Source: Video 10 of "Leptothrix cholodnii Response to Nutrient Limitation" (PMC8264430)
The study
The authors grow the filamentous bacterium Leptothrix cholodnii SP-6, whose cells can form chains inside a self-secreted sheath, in microfluidic chambers. They feed it media each depleted in one or more nutrients and follow its growth.

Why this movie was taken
It is the calcium-depletion condition of the series. Cells were pre-grown for 2 days in the complete synthetic medium (MSVP), then cultured in MSVP-Ca, the same medium made without calcium chloride and with no chelator added. Single panel, grey-scale transmitted-light view with no fluorescent marker. The square outline is taken to be the 2D chamber, stated as 100 × 100 µm and about 1.3 µm high, so cells grow in one plane. Temperature 25 °C. The printed clock runs from 00:00 to 41:35, read as hours:minutes; with 500 frames this fits 5 min per frame. The scale bar length is not stated; if the chamber is 100 µm wide, the bar is about 10 µm.

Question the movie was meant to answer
How do cells and any filaments they form grow and behave over time when calcium is left out of the medium?

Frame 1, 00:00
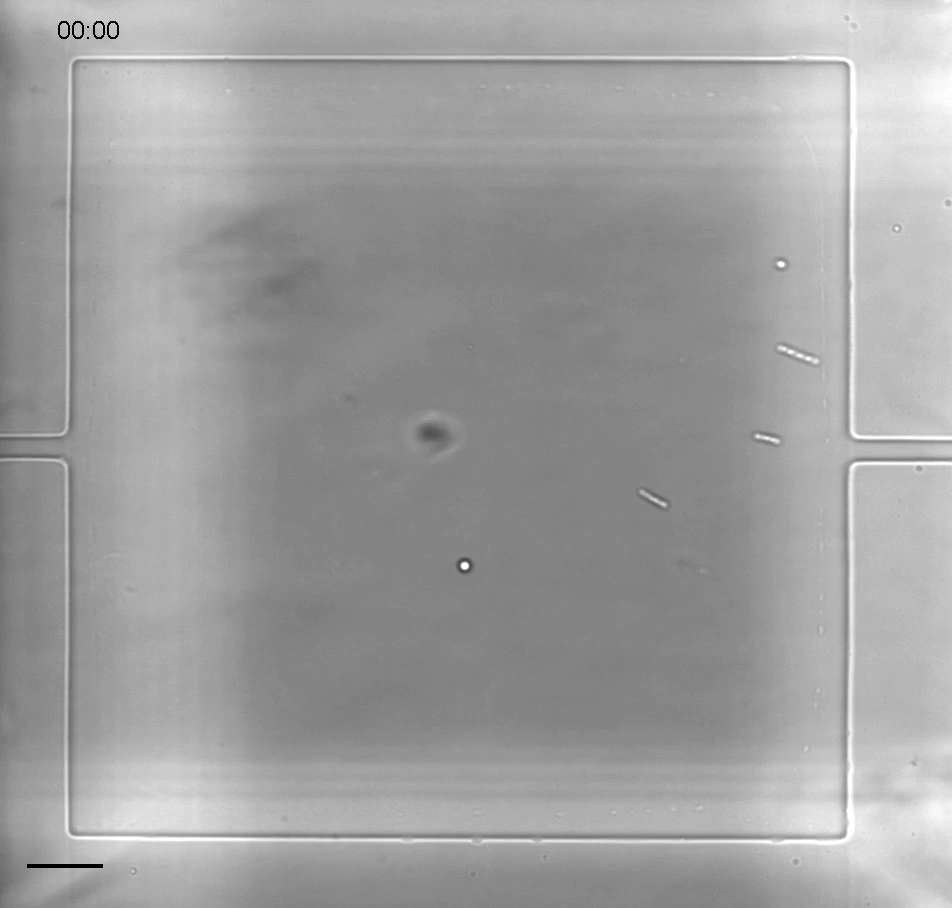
Leptothrix cholodnii is a rod-shaped bacterium that grows by elongating and dividing across its length. Daughters normally stay end to end, because the cells secrete fine polysaccharide-rich fibrils that weave into a sheath around the chain. A filament therefore depends on two things: growth, which supplies new cells, and the sheath, which holds them in line. Carboxyl groups in these fibrils are thought to bind metal cations (PMC5529543), so calcium may bridge the polymers. Calcium also protects a close relative from autolysis (PMC4381217), so cells may need it for their envelope too. Leaving it out of the medium should show whether growth and chaining can be uncoupled: do the cells stop dividing, or do they multiply without staying together?

The population is now at its founding stage. Three short rods, roughly 3.5 to 6 µm long, lie well apart toward one side of a nearly empty chamber, so space is not yet limiting. Bright beads inside them, clearest in the longest, are probably storage granules such as polyhydroxybutyrate, built up during pre-growth in complete medium. Each rod is a single cell or at most a very short chain, and no sheath can be resolved. The founders may still carry calcium, so early growth could partly reflect that reserve.

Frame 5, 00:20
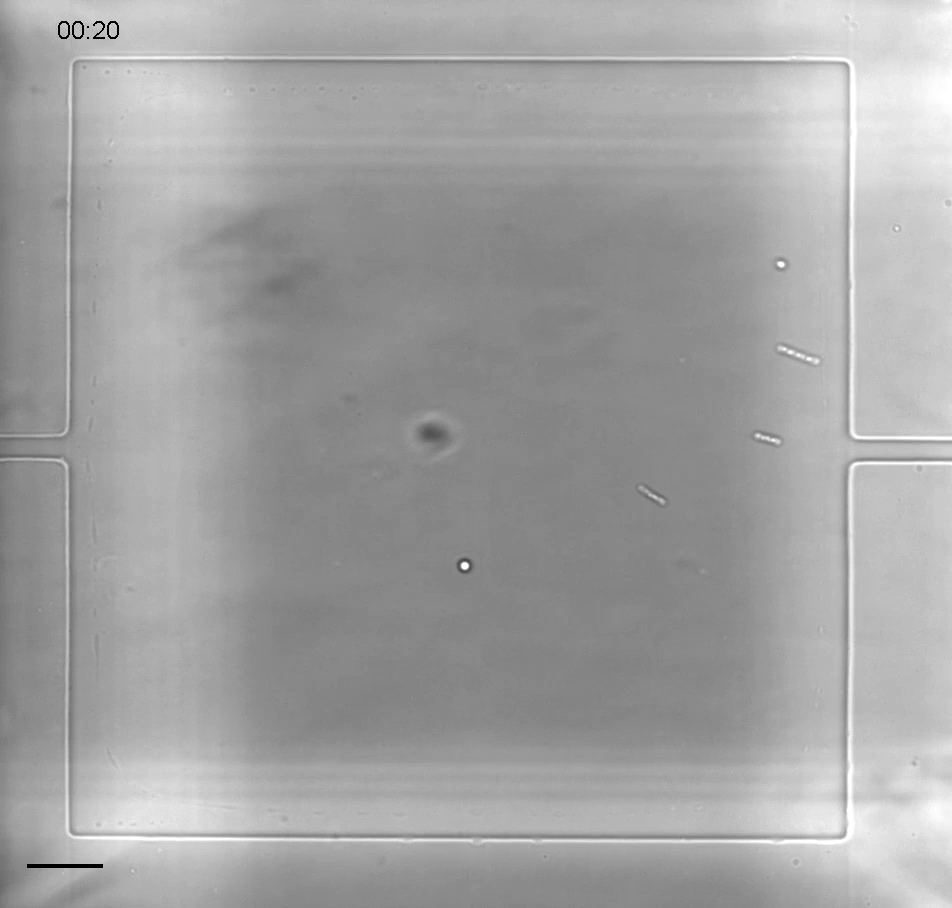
The founders are not yet measurably growing. All three rods keep their lengths, and none has divided or started a chain. Twenty minutes is probably only a small fraction of a generation, so this fits slow elongation or a lag after the medium change as well as a calcium effect.

What does differ between the cells is how firmly they are held. The two rods nearest the side wall stay in place, while the innermost one swings roughly 20° and then returns to about its first orientation, with one end moving much less than the other. It may be loosely tethered near that pole by a little secreted polymer, with flow or thermal motion turning it. Weak wedging in the shallow chamber could do the same, and flagellar movement cannot be excluded. All three rods carry beads, so storage granules are not special to the longest; slight focus differences set how clearly they appear.

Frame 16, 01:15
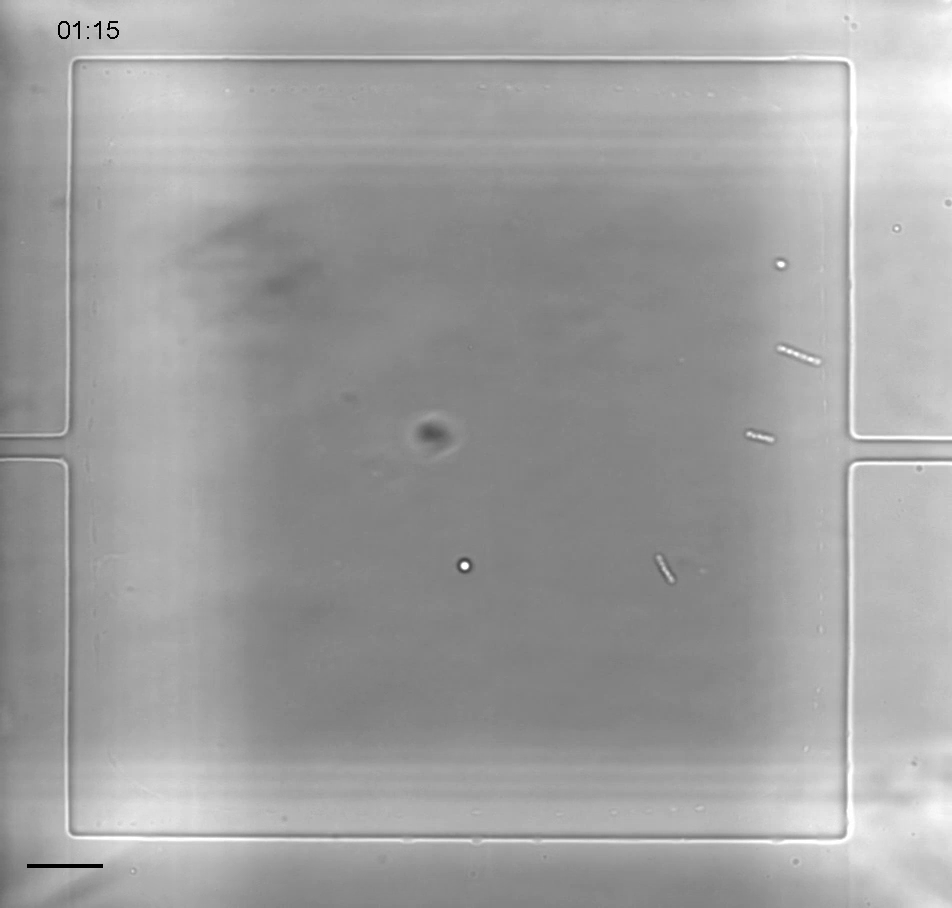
The cells are losing their hold on the chamber before any of them has divided. The innermost rod first turns almost in place up to 00:50, then travels about 4 µm by 00:55 and as far again by 01:05, before nearly stopping while still turning. A tether that slips or breaks fits this sequence, and its later pause suggests it catches again or wedges. The middle rod stays put until 01:05, then slides about 1 µm inward along its axis, while the longest keeps its place. The rods move separately and in different directions, so stage drift cannot explain it; local flow or motility could.

Weak calcium bridging in the secreted polymer would loosen adhesion, but this movie alone cannot separate that from young cells having made little polymer yet. Growth has barely begun: the middle rod is perhaps 6% longer and the longest about 2%, close to the measurement limit, while the innermost keeps its length. That fits a lag after the medium change, with slow elongation starting in one or two cells.

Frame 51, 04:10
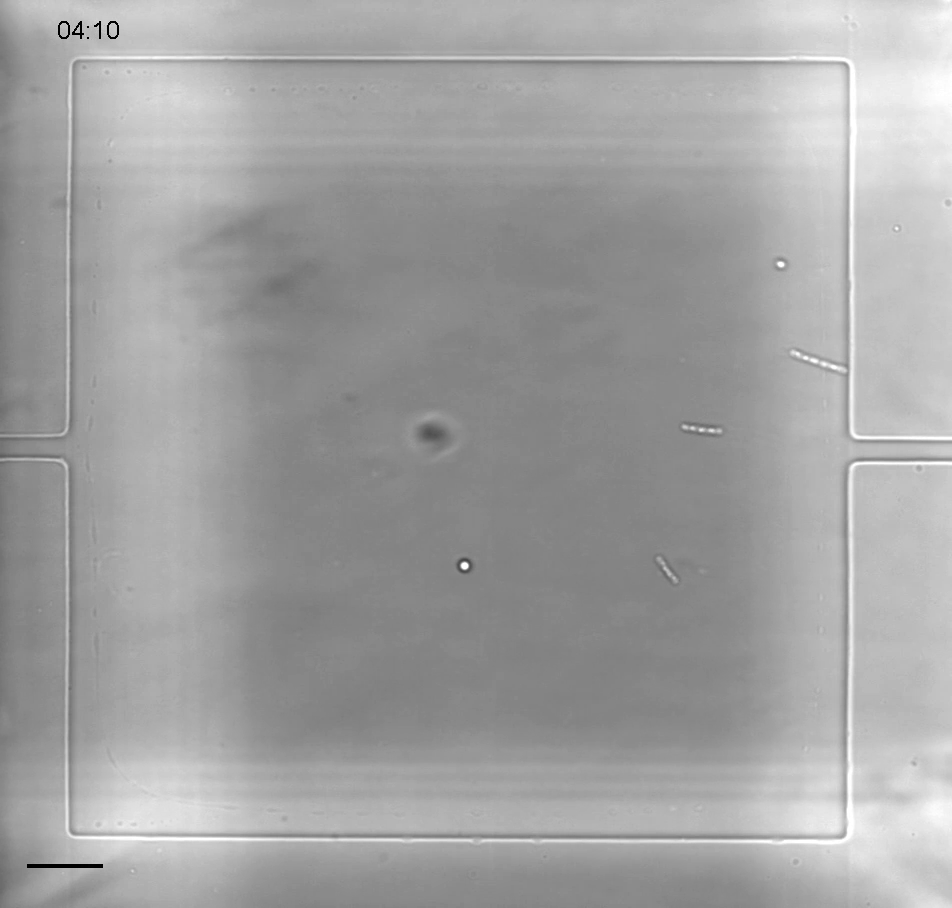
Two of the three founders are now clearly elongating, so leaving calcium out has not stopped biomass synthesis. The rod nearest the wall lengthens from about 6 to 7.5 µm and the middle one from about 3.8 to 5.4 µm. At that rate the middle rod would double in roughly 5.5 h and the wall-side rod in about 9 h. The innermost gains 5% at most, so growth remains unproven for this one. Residual calcium could still be supporting the growth. Neither elongating rod visibly separates, though septa would be hard to see between the granules.

Adhesion varies too. The middle rod slides about 7 to 8 µm inward along its axis, fastest at first, and two very faint parallel lines about 1 µm apart now mark where its body lay. Such a track, about one cell wide, suggests the rod was in contact with the surface and left polymer, or perhaps a thin sheath-like shell, behind it. The wall-side rod initially extends with its inner end almost fixed, then slides outward after about 02:15 until its outer pole reaches the wall. These opposite directions argue against one uniform current; local flow or surface motility, with weak attachment, could explain them. The innermost rod is held again, turning only slightly.

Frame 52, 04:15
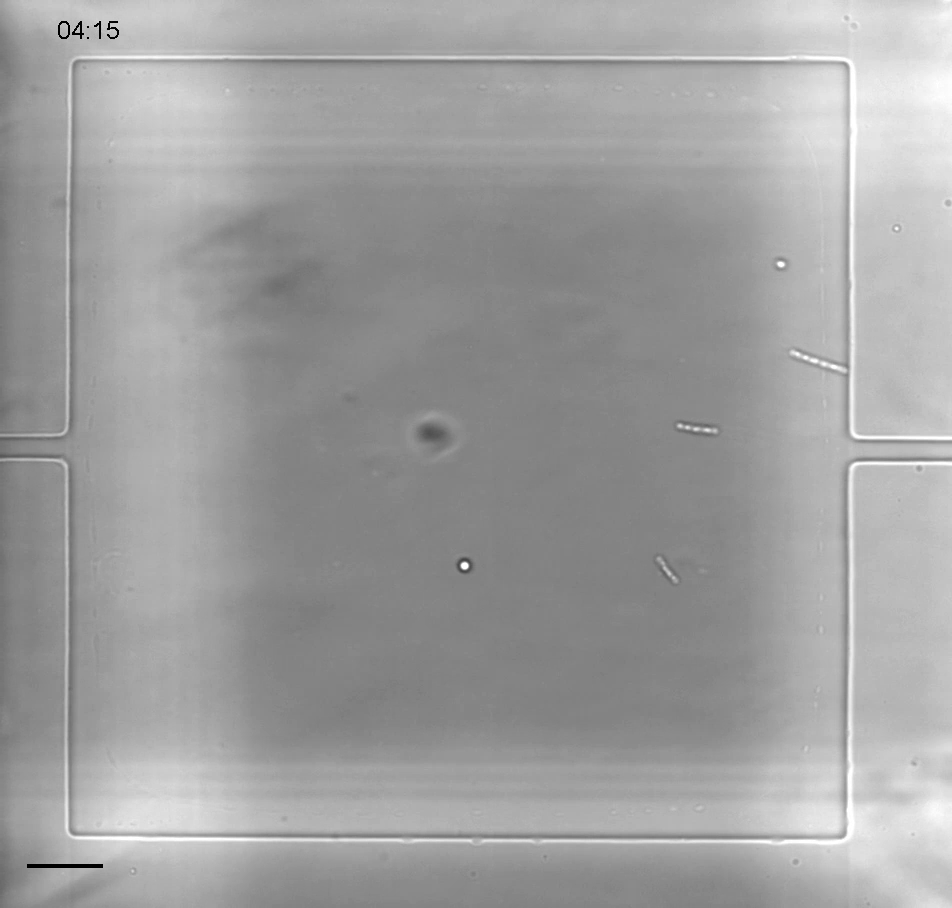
The middle rod is still slipping along the chamber surface, while the other two founders hold their places within measurement error. It moves about 0.5 µm inward, nearly along its long axis. Both poles shift together, so this is displacement rather than elongation. A freely suspended cell this size would probably diffuse several micrometres in five minutes and a swimming one much farther, so this rod seems weakly held, by a little secreted polymer or by the shallow chamber, and creeps or slips in short steps. Gentle local flow could drive that, and slow surface motility remains possible. The axial direction does not decide between them, since a rod also meets least drag lengthwise.

No rod measurably lengthens or divides. At the earlier growth rate, five minutes would add only about 1%, too little to resolve, so this says nothing new about whether growth continues without added calcium.

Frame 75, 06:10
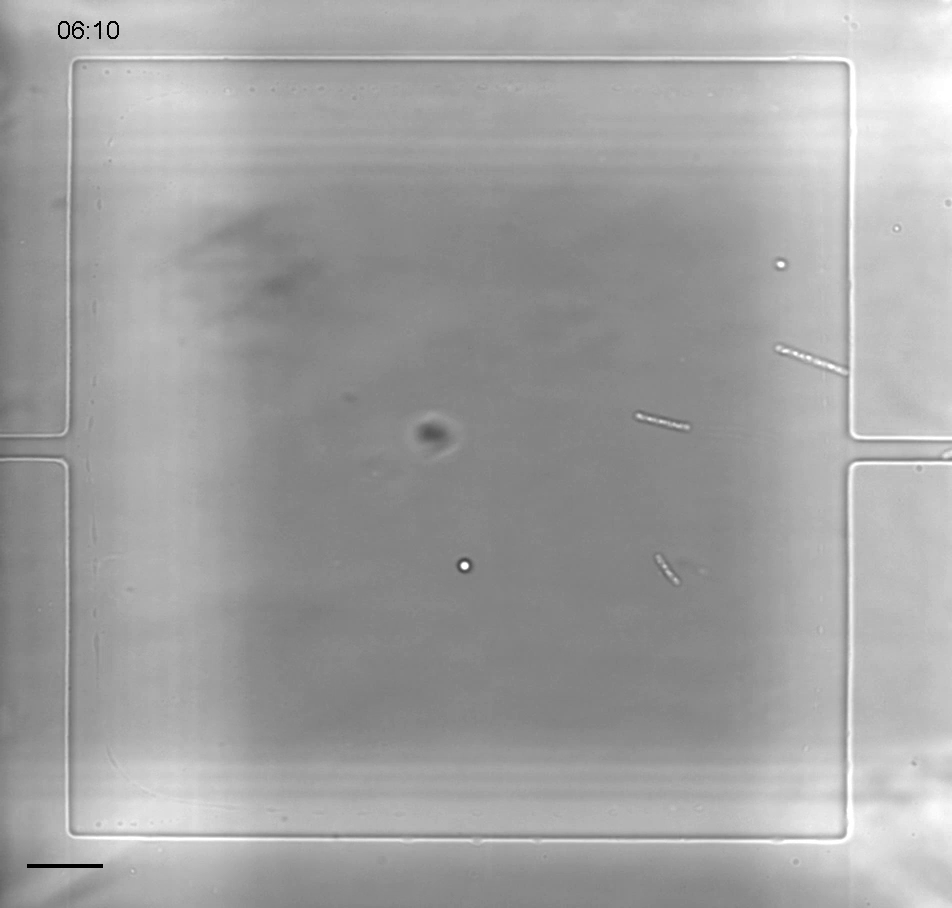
All three founders are now building biomass without added calcium, and growth has not slowed. The middle rod lengthens from about 5.4 to 7.1 µm, making it roughly twice its starting length, and the wall-side rod from 7.5 to 9.6 µm. These rates imply doubling in roughly 5 to 5.5 h, no slower than before. The third founder, previously called innermost, begins to elongate from about 05:00, gaining about a tenth to reach 4.7 µm, so its long standstill was probably a lag. The middle rod may now contain at least two cells, but no septum or separation is clear, so cohesion of daughters remains untested.

The wall-side rod keeps its outer pole at the wall while its inner end advances steadily; growth against this barrier probably pushes it inward. The middle rod slides inward until about 05:30, then nearly stops, and later extension is mainly at its inner end, suggesting renewed attachment or wedging. A bright object just visible in the side channel may be another cell arriving.

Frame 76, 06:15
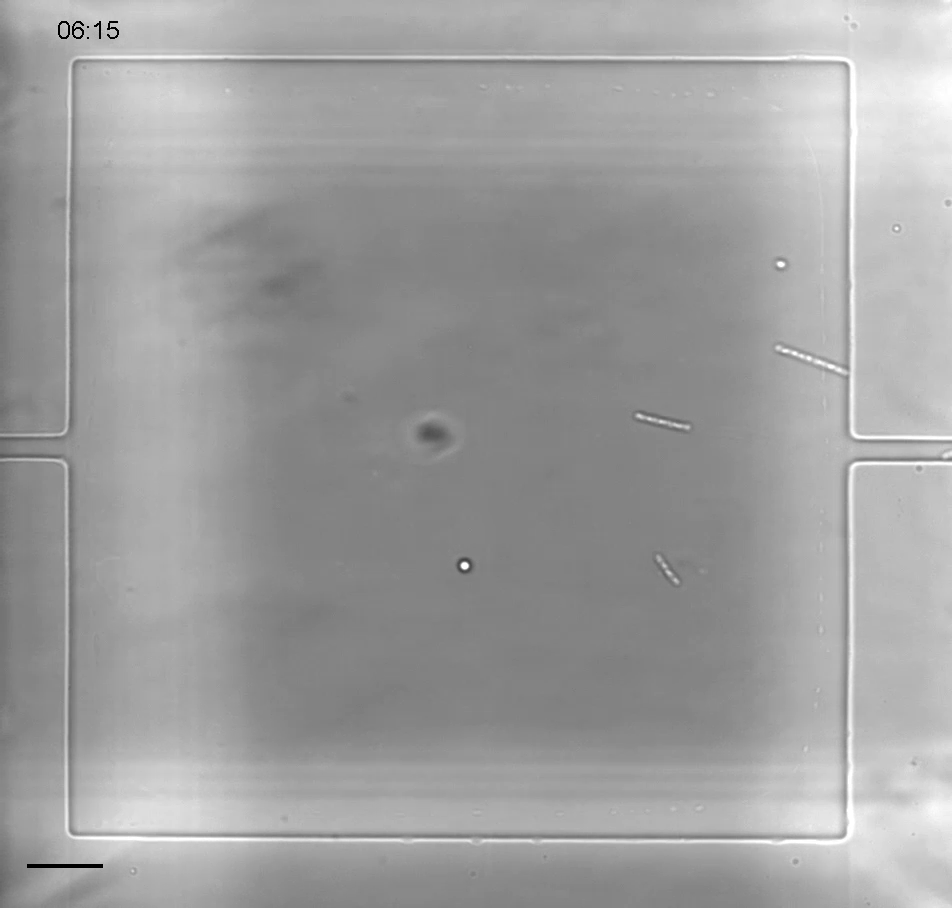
All three founders now hold their places, so the middle rod's recent arrest continues. Both of its poles stay put within measurement error, whereas over five minutes at 04:10 it slipped about 0.5 µm. Secreted polymer may be gripping the surface again despite the missing calcium, or the longer rod may simply be wedged in the shallow chamber; so short a pause cannot separate these. The faint paired track along its earlier path also stays in place, so whatever it left is fixed there and is not washed away.

No rod measurably lengthens, bends or separates. At the recent doubling time of about 5 to 5.5 h, five minutes would add only around 0.1 µm, so this stillness does not mean growth has stopped. The possible cell in the side channel also stays where it was, so if it is a cell it is held there, not being swept in.

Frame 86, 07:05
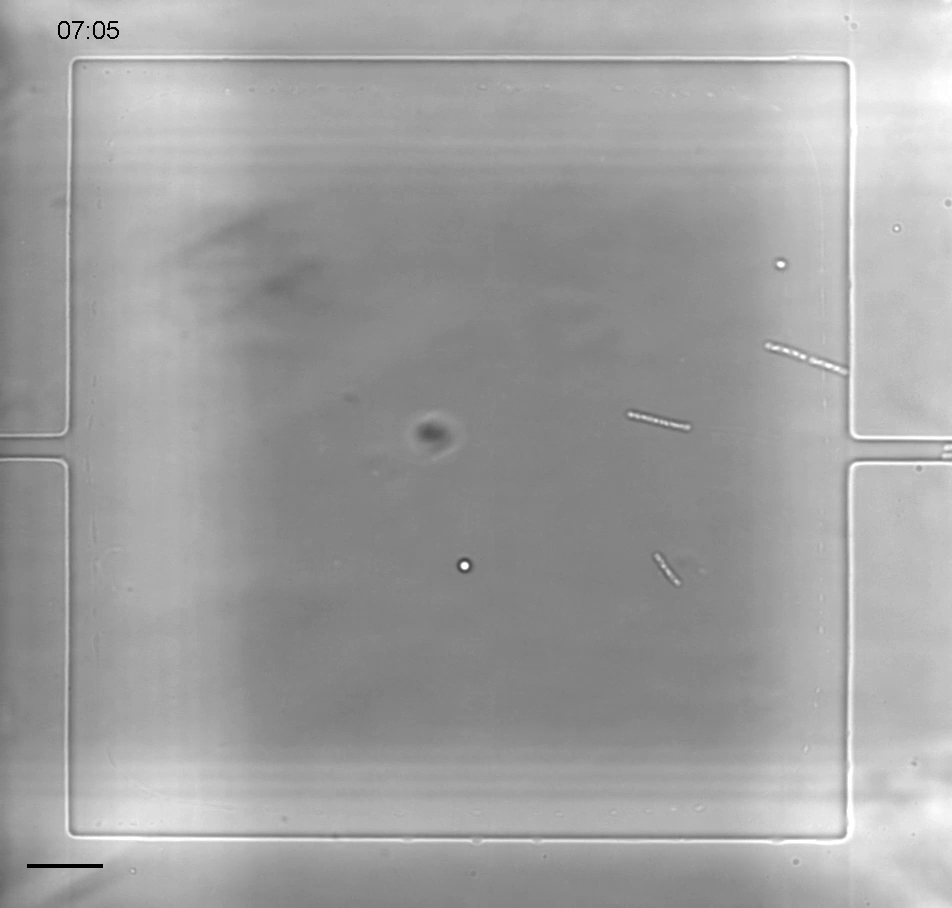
The cells keep building biomass without added calcium, and the wall-side rod now shows a likely division site. It lengthens by about 15% in 50 min, to nearly 11 µm, and a narrow break in its row of granules appears close to mid-length. A forming septum, or a completed division with the daughters still in contact, would explain this gap; uneven granule spacing remains possible. The two halves stay in line, so nothing has separated yet, although the wall and shallow chamber could hold them there without a sheath.

The middle rod also gains about 15%, reaching about 8.4 µm. Both rates imply doubling in roughly 4 h, at least as fast as before. Its outer pole stays fixed while the inner one advances, so it is growing from an anchored or wedged end, no longer sliding. The third founder gains about 8%, reaching 5 µm, so it keeps growing after its lag.

A second bright streak joins the first in the side channel late on, possibly another cell arriving.

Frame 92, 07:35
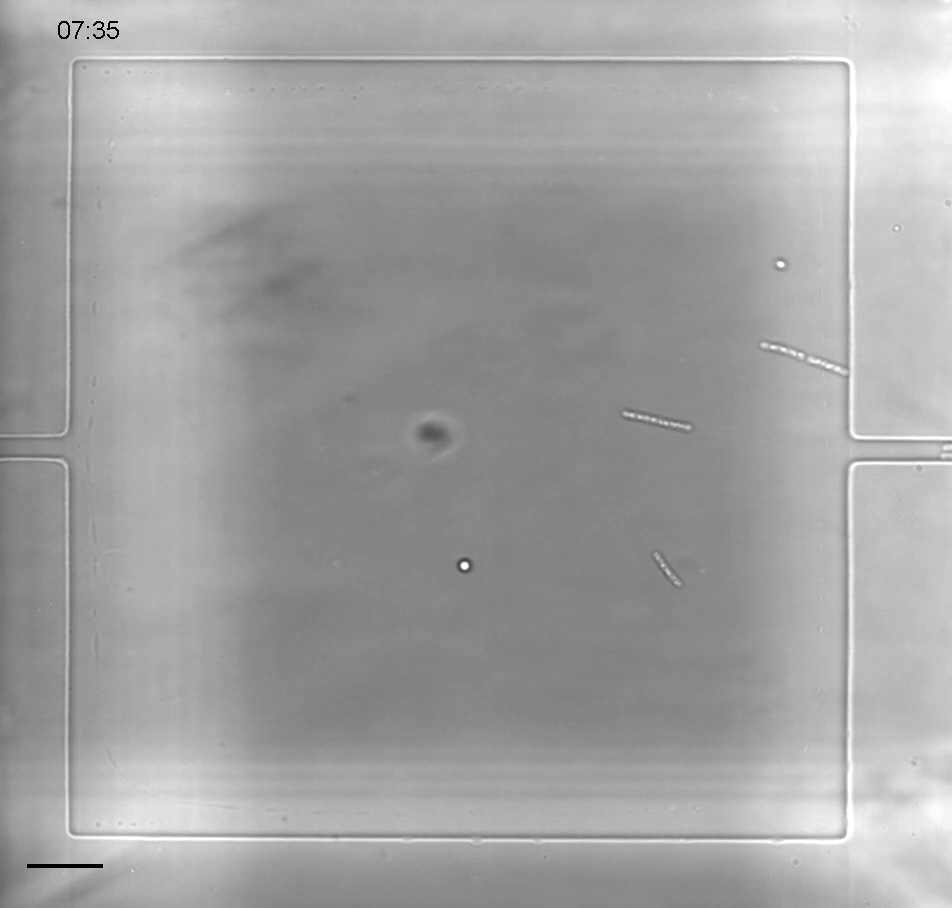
All three founders keep elongating without added calcium, and the likely division site in the wall-side rod is holding up. Its narrow granule-free break stays near mid-length throughout, which favours a septum or two touching daughters over chance granule spacing, although no cross-wall is resolved. The halves stay end to end, perhaps with a very slight bend at the break. That shows they remain together for at least 30 min, but the wall and shallow chamber could hold them as well as residual envelope or secreted polymer.

The wall-side rod lengthens by about 5%, to roughly 11.5 µm, and the middle one by nearly a tenth, to about 9 µm. Both extend mainly at their inner ends while their outer poles stay put, as before. The third founder holds its place and gains about 6%, to 5.4 µm, continuing its steady rise. The differences in rate are close to measurement error. The possible cells in the side channel have not entered the chamber.

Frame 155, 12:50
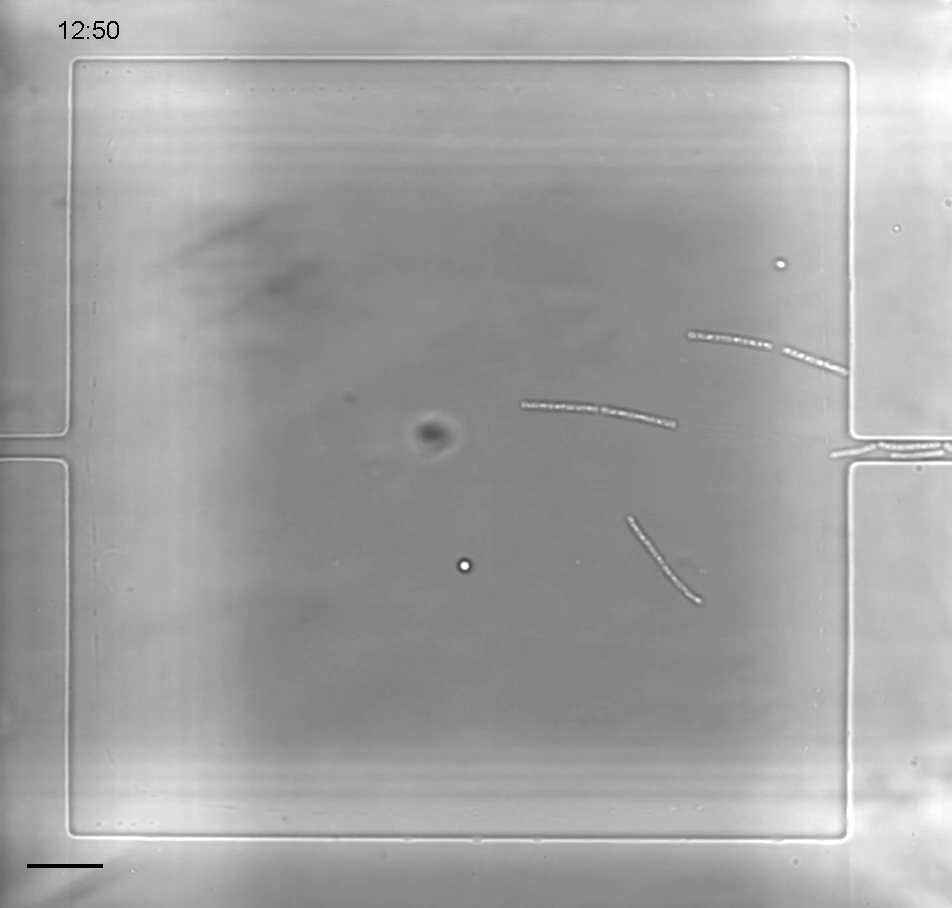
The two halves of the wall-side founder come apart without added calcium, the first visible parting in the chamber. Its granule-free break persists until 12:00, then opens into a gap of about 1.5 µm by 12:50. The old break position fits, so this was probably a completed division whose daughters stayed together for hours. Too little secreted polymer, or poor calcium bridging, could explain the parting. The pieces stay in line, however, so unresolved sheath or polymer may still span the gap. The fragments, about 11 and 8.5 µm long, may each hold several cells.

Growth continues regardless. The middle rod reaches about 20 µm, doubling in about 4.6 h, and stays in line across a break near mid-length. The third founder reaches roughly 14.5 µm, doubling in under 4 h, so it was lagging rather than arrested. Both its poles advance, so neither is anchored. The wall-side lineage is slower, near 7 h. In complete medium in the same study, filaments doubled in about 2.4 h, so even the fastest growth here looks slow.

The streaks in the channel are now clearly rods; one reaches the chamber mouth after a quick advance between 10:10 and 11:05, perhaps pushed by growth behind it.

